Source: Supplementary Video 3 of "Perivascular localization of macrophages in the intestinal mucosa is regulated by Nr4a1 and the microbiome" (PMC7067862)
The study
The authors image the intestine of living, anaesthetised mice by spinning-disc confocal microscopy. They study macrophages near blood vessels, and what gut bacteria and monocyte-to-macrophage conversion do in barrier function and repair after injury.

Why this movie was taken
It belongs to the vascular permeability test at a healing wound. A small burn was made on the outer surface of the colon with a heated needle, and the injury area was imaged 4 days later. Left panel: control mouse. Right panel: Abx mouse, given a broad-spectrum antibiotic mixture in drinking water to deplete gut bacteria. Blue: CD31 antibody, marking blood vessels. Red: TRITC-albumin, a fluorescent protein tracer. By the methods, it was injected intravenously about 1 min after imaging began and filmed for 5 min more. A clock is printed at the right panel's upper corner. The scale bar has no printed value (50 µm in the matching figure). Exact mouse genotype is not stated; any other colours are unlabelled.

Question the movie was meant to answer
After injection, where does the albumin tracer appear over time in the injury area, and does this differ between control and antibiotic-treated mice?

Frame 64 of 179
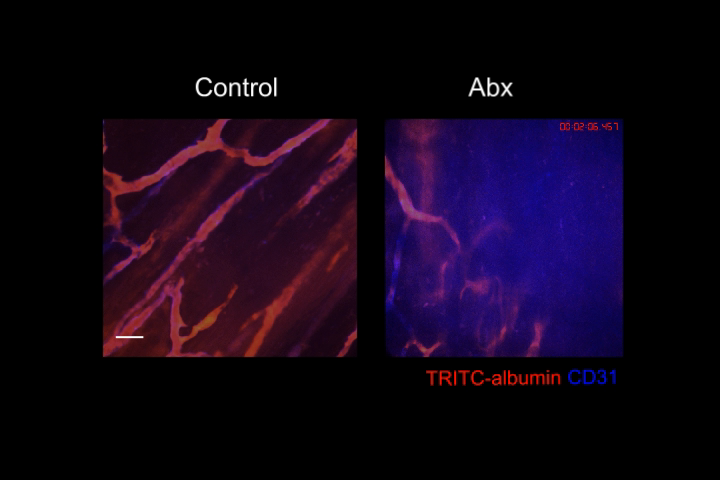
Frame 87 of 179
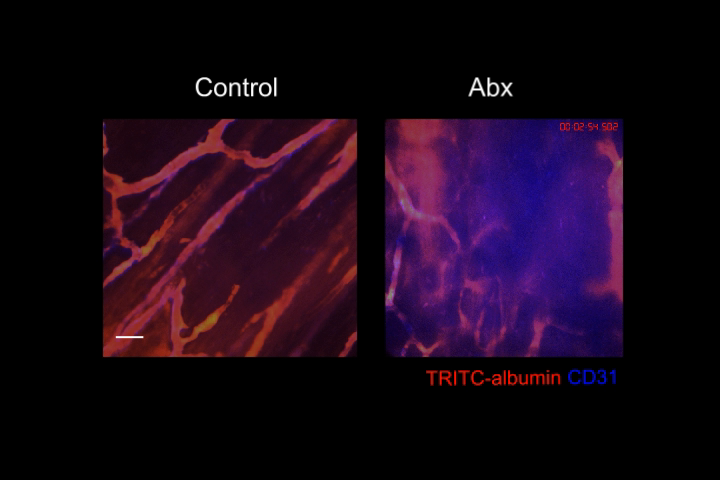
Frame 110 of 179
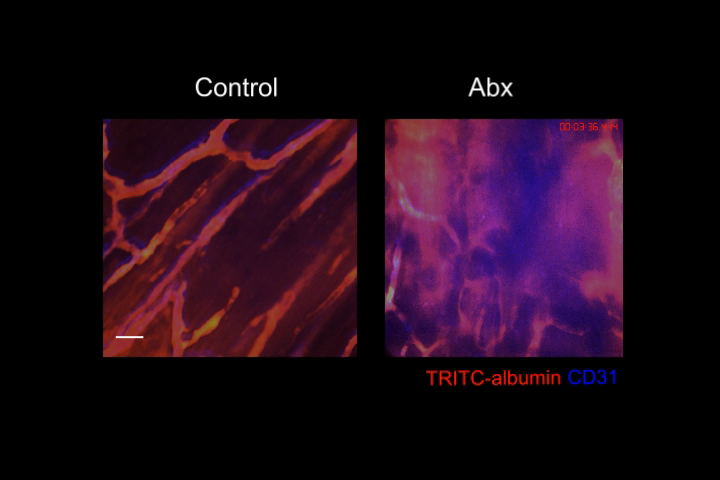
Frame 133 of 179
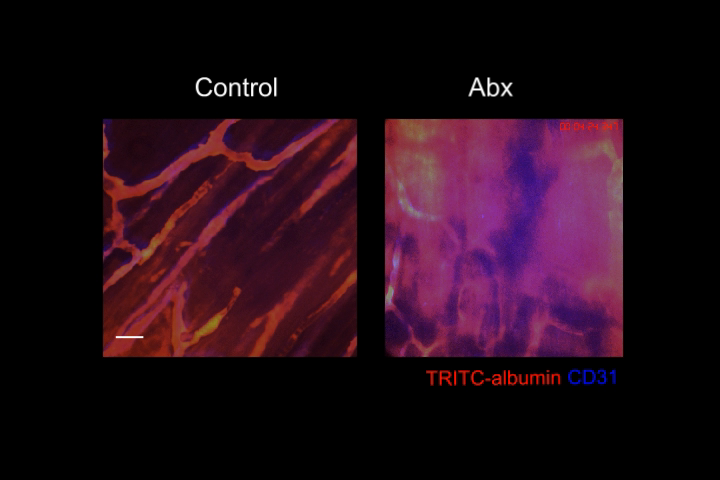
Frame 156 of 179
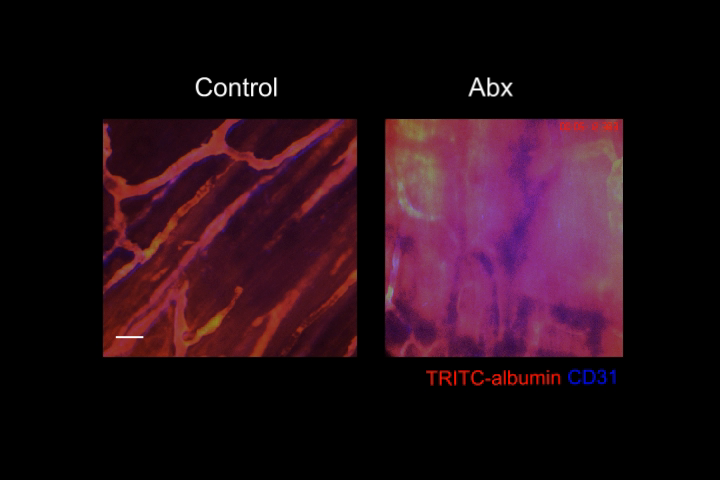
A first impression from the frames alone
A blind-ended lumen accumulates more albumin than the vessel feeding it. Seen: the branch fills gradually to a narrow tip, keeps brightening for minutes, becomes one of the brightest lumens in the field and ends in a rounded, confined bulb with no halo. Its wide base also shows an added unlabelled signal that other lumens showed mainly at the first bolus peak. Inference: a true dead end can receive continuing inflow only if fluid leaves it. Water may filter through the young wall while albumin is held back, concentrating protein in the lumen. Plasma entering with few red cells could also explain about a twofold excess, so skimming alone may be enough. If filtration is right, this sprout would be sealed to protein but permeable to water, a barrier state that the leak test does not score.

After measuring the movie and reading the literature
Slow-filling vessel stub brightens, then levels off
In one healing mouse colon wound, one side branch that looks blind slowly fills with injected fluorescent albumin and its widest part becomes 1.6 to 1.9 times as bright as its parent vessel, but it mostly levels off within about two minutes, which ordinary plasma with few red cells could explain.

The cause cannot be tested in this movie: red cells are unlabelled, there is one plane, and the display is saturated. What can be seen is one branch in one control mouse.

That branch fills late and ends up brighter than its parent. At first pass the parent shines while the branch is nearly dark; over about two minutes the belly climbs from 30 to 112 units while the parent sits near 65. The tracer stops about 145 µm from the parent, without a growing halo. Red is saturated in almost every lumen, but green follows red at a fixed quarter and continues above the ceiling. The yellow is therefore most simply the same tracer, not another label.

The brightening is not open-ended on the measure that follows tissue movement: it levels off with a time constant of 42 seconds. A fixed-position measure still shows a late rise of 5.4 ± 2.6 per minute, but it loses the moving branch in some frames. The excess over the parent is 1.6-1.9 in drift-corrected data; single line profiles scatter from 0.59 to 2.22. The narrow tip never exceeds the parent.

Plasma with few red cells beside ordinary blood would give about this excess if the parent holds 37-47% red cells, which is high for small vessels. Diffusion alone could fill the branch in tens of seconds. A second slow segment, joined to a capillary junction, reaches a similar top brightness, arguing that a dead end is not required. But only two of five slow paths are clearly brighter than ordinary vessels, and on a median measure the second segment's excess is small. I therefore withdraw any general rule about slow vessels and put plain plasma filling at about 60%, with optical or display effects next at 22%.

Filtration through a sealed wall predicts continued enrichment, greatest at the tip. Neither is shown, and the first reader's refuting condition, levelling near cell-free plasma, is roughly met. A self-limiting form is not excluded (6-8%). Nor is this proven to be a sprout: its CD31 signal before injection is near background (35 against 31, parent 66), and a blocked, regressing or diving vessel fits.

The source figure prints the yellow branch without comment; its plots score only tracer outside CD31 vessels. A nearly CD31-negative lumen could enter that score, which was not tested. Tracer-filled blind sprouts are published; only this one filling curve is new. The two other movies have no tracer.

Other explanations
1. Optical depth, focus or display nonlinearity above the red ceiling as the main cause. For: red saturated, one plane, continuous tissue drift, strong dependence on where the profile is placed (0.59-2.22), other slow paths not bright. Against: ordinary vessels agree closely with each other while the belly stands out under every drift-tolerant measure. About 22%.
2. Water filtration with albumin retained. For: apparent closed end, no halo, ratio at the upper edge of the plasma limit, possible small late rise in the fixed mask. Against: levelling on the better measure, tip dimmer than parent (thinness confounds), a second, apparently connected segment similarly bright at its top pixels. Self-limiting filtration would also level off. About 8%.
3. Dye binding to clot or dead wall at the burn. For: little CD31 in the branch. Against: fills as a lumen with cell-shaped gaps. About 6%.
4. Trapped first-pass plasma. Against: belly was dim (28-30) just after the bolus and rose after the parent had fallen to about 60. About 3%.
5. Lymphatic. Against: filling begins at the parent inlet. About 1%.

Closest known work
Nearest: PMC5897326 (opened by keyword). In rat mesentery, injected 40 kDa FITC-dextran fills lumens of blind-ended PECAM+ sprouts to the tip cell. Same: tracer inside blind lumens. Differs: fixed tissue, no time course, no comparison with parent brightness.
PMC6045577 (opened by keyword): wounded mouse cornea, extending sprouts often lumenised and filled by TRITC-dextran. Differs: no filling kinetics or excess brightness.
PMC4190897 (opened by keyword): review; small vessels have lower haematocrit than large ones. PMC4735796 (search opening only): uneven red-cell distribution at bifurcations. PMC3790673 (search opening only): red-cell traffic into microchannel branches.
Left as new: only the filling curve and brightness ratio of one branch in a healing colon burn. No searched title or abstract reported filtration-driven protein concentration in a blind sprout.

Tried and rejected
Red intensity as tracer measure (saturated). Green as another label (proportional to red). Trapped bolus (timing). Leak at the tip (none beyond general tissue rise). 'All slow segments share one ceiling' withdrawn: 2 of 5 clearly bright. Automatic arrival-time map: dominated by tissue drift, which paints one edge of every vessel as late, so not used to count. Uncorrected line profiles: parts fall off the vessel. Whole-panel drift correction after about frame 100: imperfect, so late fixed-mask slopes are reported but weighted low. True blind end: undecidable in one plane.

